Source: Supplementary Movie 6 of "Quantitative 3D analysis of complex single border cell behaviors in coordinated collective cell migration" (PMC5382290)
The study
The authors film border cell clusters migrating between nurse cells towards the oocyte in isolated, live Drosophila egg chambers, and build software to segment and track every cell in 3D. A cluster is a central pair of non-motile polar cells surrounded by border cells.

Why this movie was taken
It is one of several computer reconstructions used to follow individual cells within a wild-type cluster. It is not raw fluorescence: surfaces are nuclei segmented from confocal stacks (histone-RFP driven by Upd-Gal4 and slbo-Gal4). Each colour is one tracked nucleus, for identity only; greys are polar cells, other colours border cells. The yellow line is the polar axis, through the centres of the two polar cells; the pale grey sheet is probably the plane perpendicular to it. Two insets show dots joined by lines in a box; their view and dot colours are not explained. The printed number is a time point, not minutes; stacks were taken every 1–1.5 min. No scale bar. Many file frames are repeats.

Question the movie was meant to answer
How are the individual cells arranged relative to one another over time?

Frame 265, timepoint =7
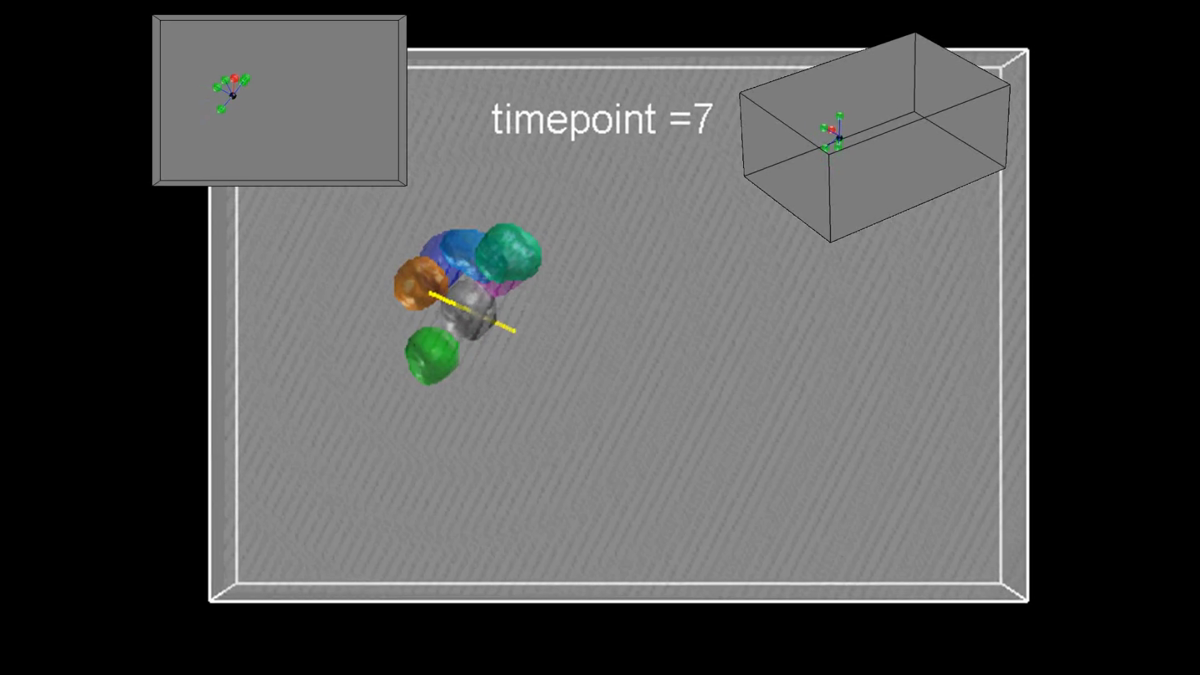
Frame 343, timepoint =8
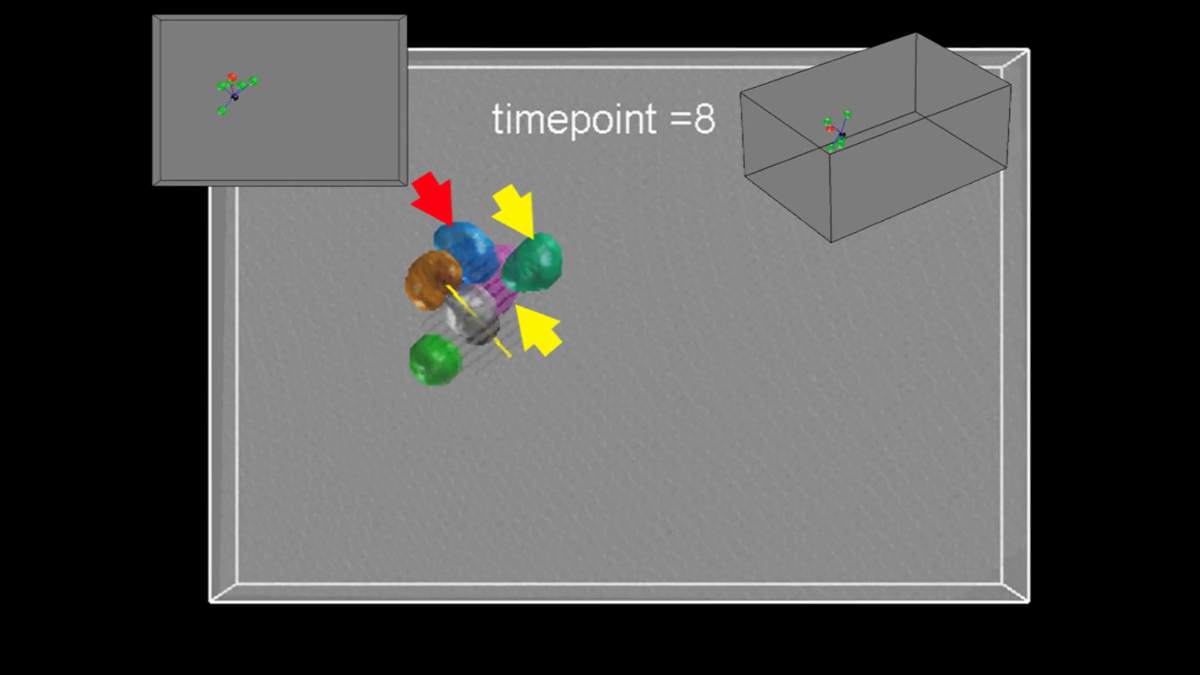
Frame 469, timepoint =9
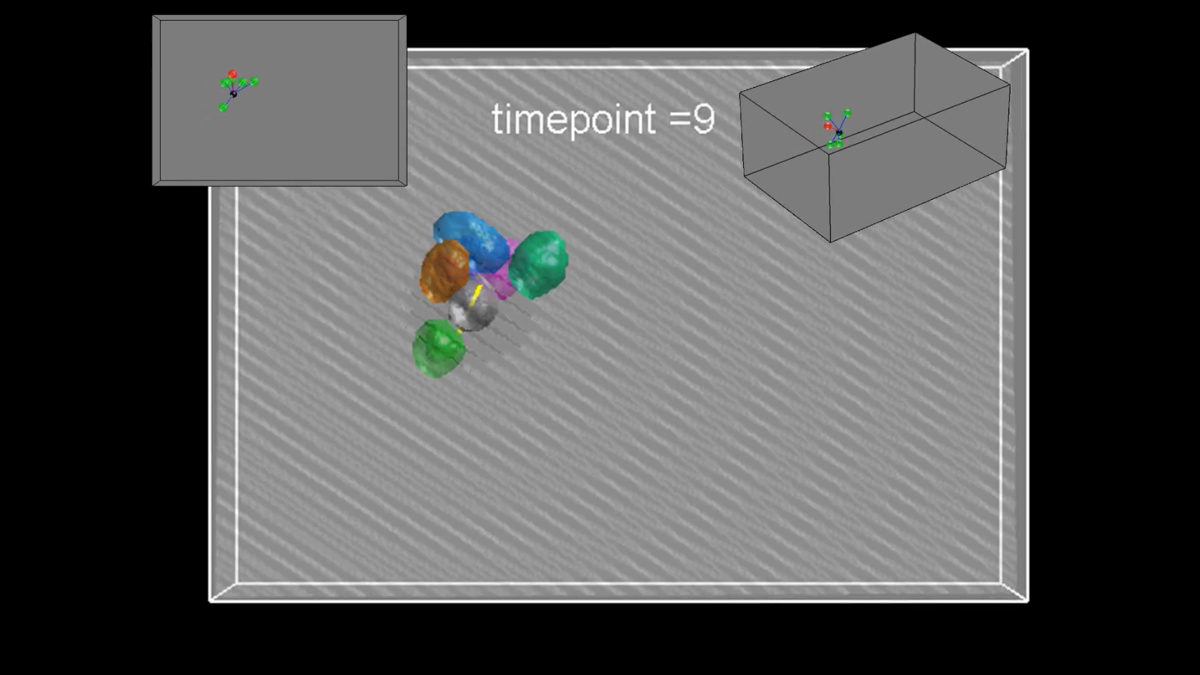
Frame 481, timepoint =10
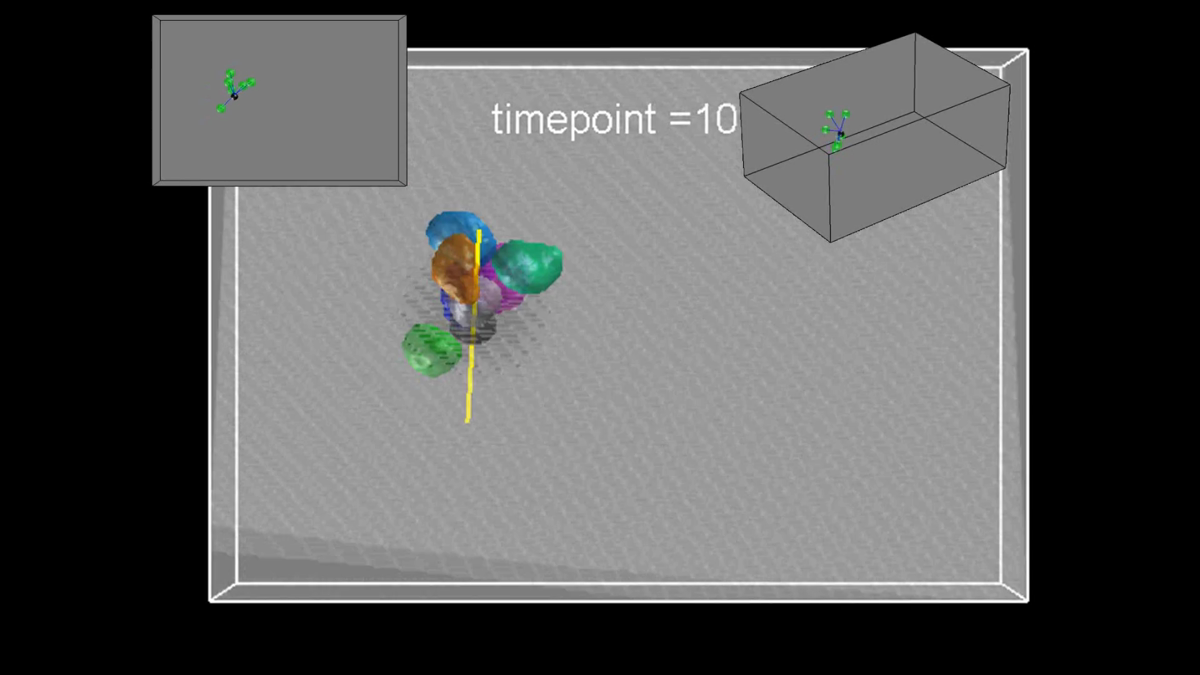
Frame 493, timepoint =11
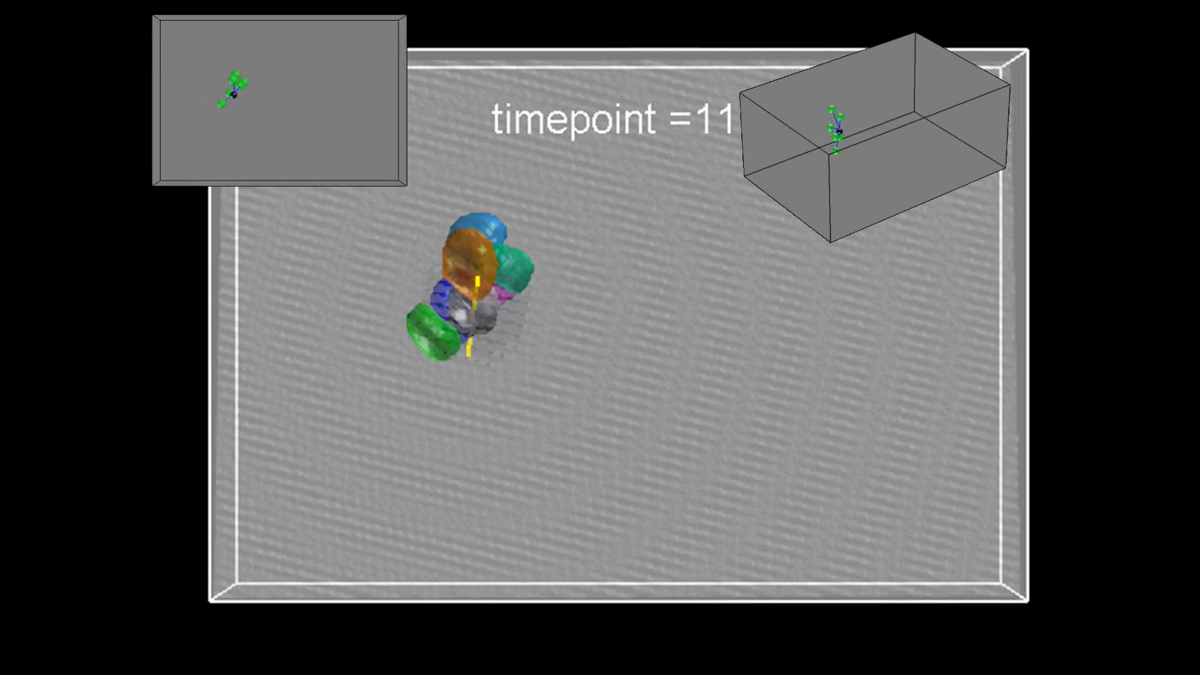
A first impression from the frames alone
One border cell is the exchange partner in both marked events and shuttles from side to side of the cluster. Seen: the authors highlight a different mover in each event, but the cell passed over is the same both times. It starts on the side away from the outlier, holds the exposed flank at 7-11, is on the opposite side at 13-21, sits on the axis end at 24, and is back beside the former outlier at 27. Inference: it may be a weakly anchored or unusually motile cell, so 'mover' and 'passed cell' could be reversed. Exchange would then be concentrated in one cell rather than shared equally. Depth hides its contacts, and this is one cluster.

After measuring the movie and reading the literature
One border cell recurs in both position swaps
In a 3D reconstruction of one migrating fruit-fly cell cluster, the same cell flanks both marked position swaps, and its distance to one other cell sets three of the four published swap peaks, but much of its side-to-side motion is the whole cluster rolling, and its label is the one most likely to have been mixed up by automatic tracking.

Border cells travel as a small ball around two polar cells. The first reader noticed that the cell passed over (teal) is the same in both exchanges the authors mark, saw it go from side to side, and asked whether it is the real mover and perhaps weakly anchored.

Three tests this needs could not be run: raw fluorescence to confirm identity, membrane signal to judge anchoring, and a second cluster with exchange. A fourth, removing the roll, gave a mixed answer.

The movie does allow a 3D check. Its two insets are calibrated views of the same nuclei, so I recovered all six border nuclei. The authors' own exchange metric, run on these tracks, peaks near all four of their Fig 4d hot spots.

The description is largely right. Teal flanks 2 of 2 marked events, lies left at t1, right at t7-11, left at about t15-22, and finishes beside blue. At t12-13 it is still in transit behind gold. The shared partner is visible in the arrows of Fig 4a.

The explanation fares less well. Leaving one cell out and asking how rigid the rest are picks blue in event 1, narrowly, and gold in event 2, clearly, as the authors say. Teal is picked between the events and during t20-24. Over the whole movie teal ranks first by this measure, but a frame-free measure puts blue first, and against the three steadiest cells teal ends only 10 degrees from its start. Exchange is uneven, but spread over three of six cells.

One result goes beyond the paper. Teal-blue distance sets 3 of its 4 exchange hot spots, including the one the text credits to gold. Two of the three share an end time.

There is a serious caution. Teal's step from t22 to t23 is the largest of 156, and blue's from t13 to t14 the second. Of 375 single label swaps, gold/teal and teal/blue at about those times most improve rigidity. Tracking was automatic after the first stack, and nuclei overlap there. Either swap alone removes teal from first place. A real exchange would also favour a swap, teal was already accelerating that way, and outline sizes are inconclusive, so the rendered movie cannot decide.

Nothing here bears on anchoring; teal's distance from the polar pair is ordinary. The raw stacks at time points 11-14 and 22-23 would settle identity; a per-cell tally across the authors' 42 movies would settle sharing.

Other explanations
1. Tracking identity swaps involving teal (about 35% for at least one). For: of 375 single pair-swaps tested, the best seven are all gold/teal (t21-24) or teal/blue (t12-14), improving lag-4 rigid rms by up to 0.99 and 0.62 from 12.4, where nuclei overlap in the main view. Teal's t22-23 step (22.4 units) is the largest of 156 (median 5.2, 95th percentile 10.1) and blue's t13-14 step (18.5) the second. Only the first stack is hand-annotated; later links are one Hungarian assignment per step on overlap and distance, which can force a leftover match (inference). Gold's outline is about 3,050 px at t23-24 versus 2,000-2,450 at t20-22, and teal's 1,100-2,400 at t23-27 versus 2,600-2,800 at t16-20. Consequence: after a teal/blue swap blue is most mobile in 60/60 noise runs, after gold/teal in 51/60; with both, teal leads 32/60. Against: a true exchange also makes a swap look better; teal was already accelerating the same way (9, 12.6, 22 units); path is no shorter with swaps (886 vs 886 or 913); gold's outline was also 2,600-3,200 px at t10-16 and falls to 2,200-2,600 at t25-27, so outline size is weak evidence. A teal/blue swap cannot alter teal-blue distance, and the two hot spots ending at t19 precede t23, so 2 of the 3 teal-blue hot spots survive both swaps (arithmetic, not rerun).
2. Whole-cluster roll and projection alone (about 10%). For: teal's net angle is 10 deg in the steady-trio frame. Against: leave-one-out angles for teal of 83-121 deg per window, and the distance changes do not depend on roll.
3. A weakly anchored or unusually motile teal cell (about 12%, overlapping with the best explanation). For: first in leave-one-out fits. Against: ordinary mean distance from the polar centre (23.6 versus 22.1 overall); blue leads the frame-free measure; anchoring untested.

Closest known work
Nearest: PMC5382290 (source, opened): neighbour exchange, sliding over polar cells, short fast bursts and four exchange events in this very cluster. Left as new: which pair sets each of the four hot spots (teal-blue 3 of 4), and that the two marked events share a partner.
PMC4395426 (opened, passages): says clusters rotate in vivo with different cells taking turns to lead, and models position switching; no repeat exchanger in the passages read.
PMC13128136 (opened, passages): phase-field model; cites positional rearrangements but omits intra-cluster rearrangement and heterogeneity.
PMC7200163 (abstract only): Pp1 and cadherin-catenin junctions hold border cells together; about dissociation on Pp1 inhibition.
PMC8129793 (abstract only): cluster tumbling on loss of nonstop.

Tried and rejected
Reversing mover and passed cell over the whole marked events: not supported by the leave-one-out fits, narrowly in event 1. Convex-hull neighbour count: uninformative (11-19 flips per cell). The Fig 4a scale bar was not used, so results are in relative units. 2D colour tracking of Movies 7 and 8 was too noisy for a control (steps up to 85 px, and swap-preferred steps there too, 1 and 2), so swap-preferred steps are not unique to this movie. First inset crops missed the dots.

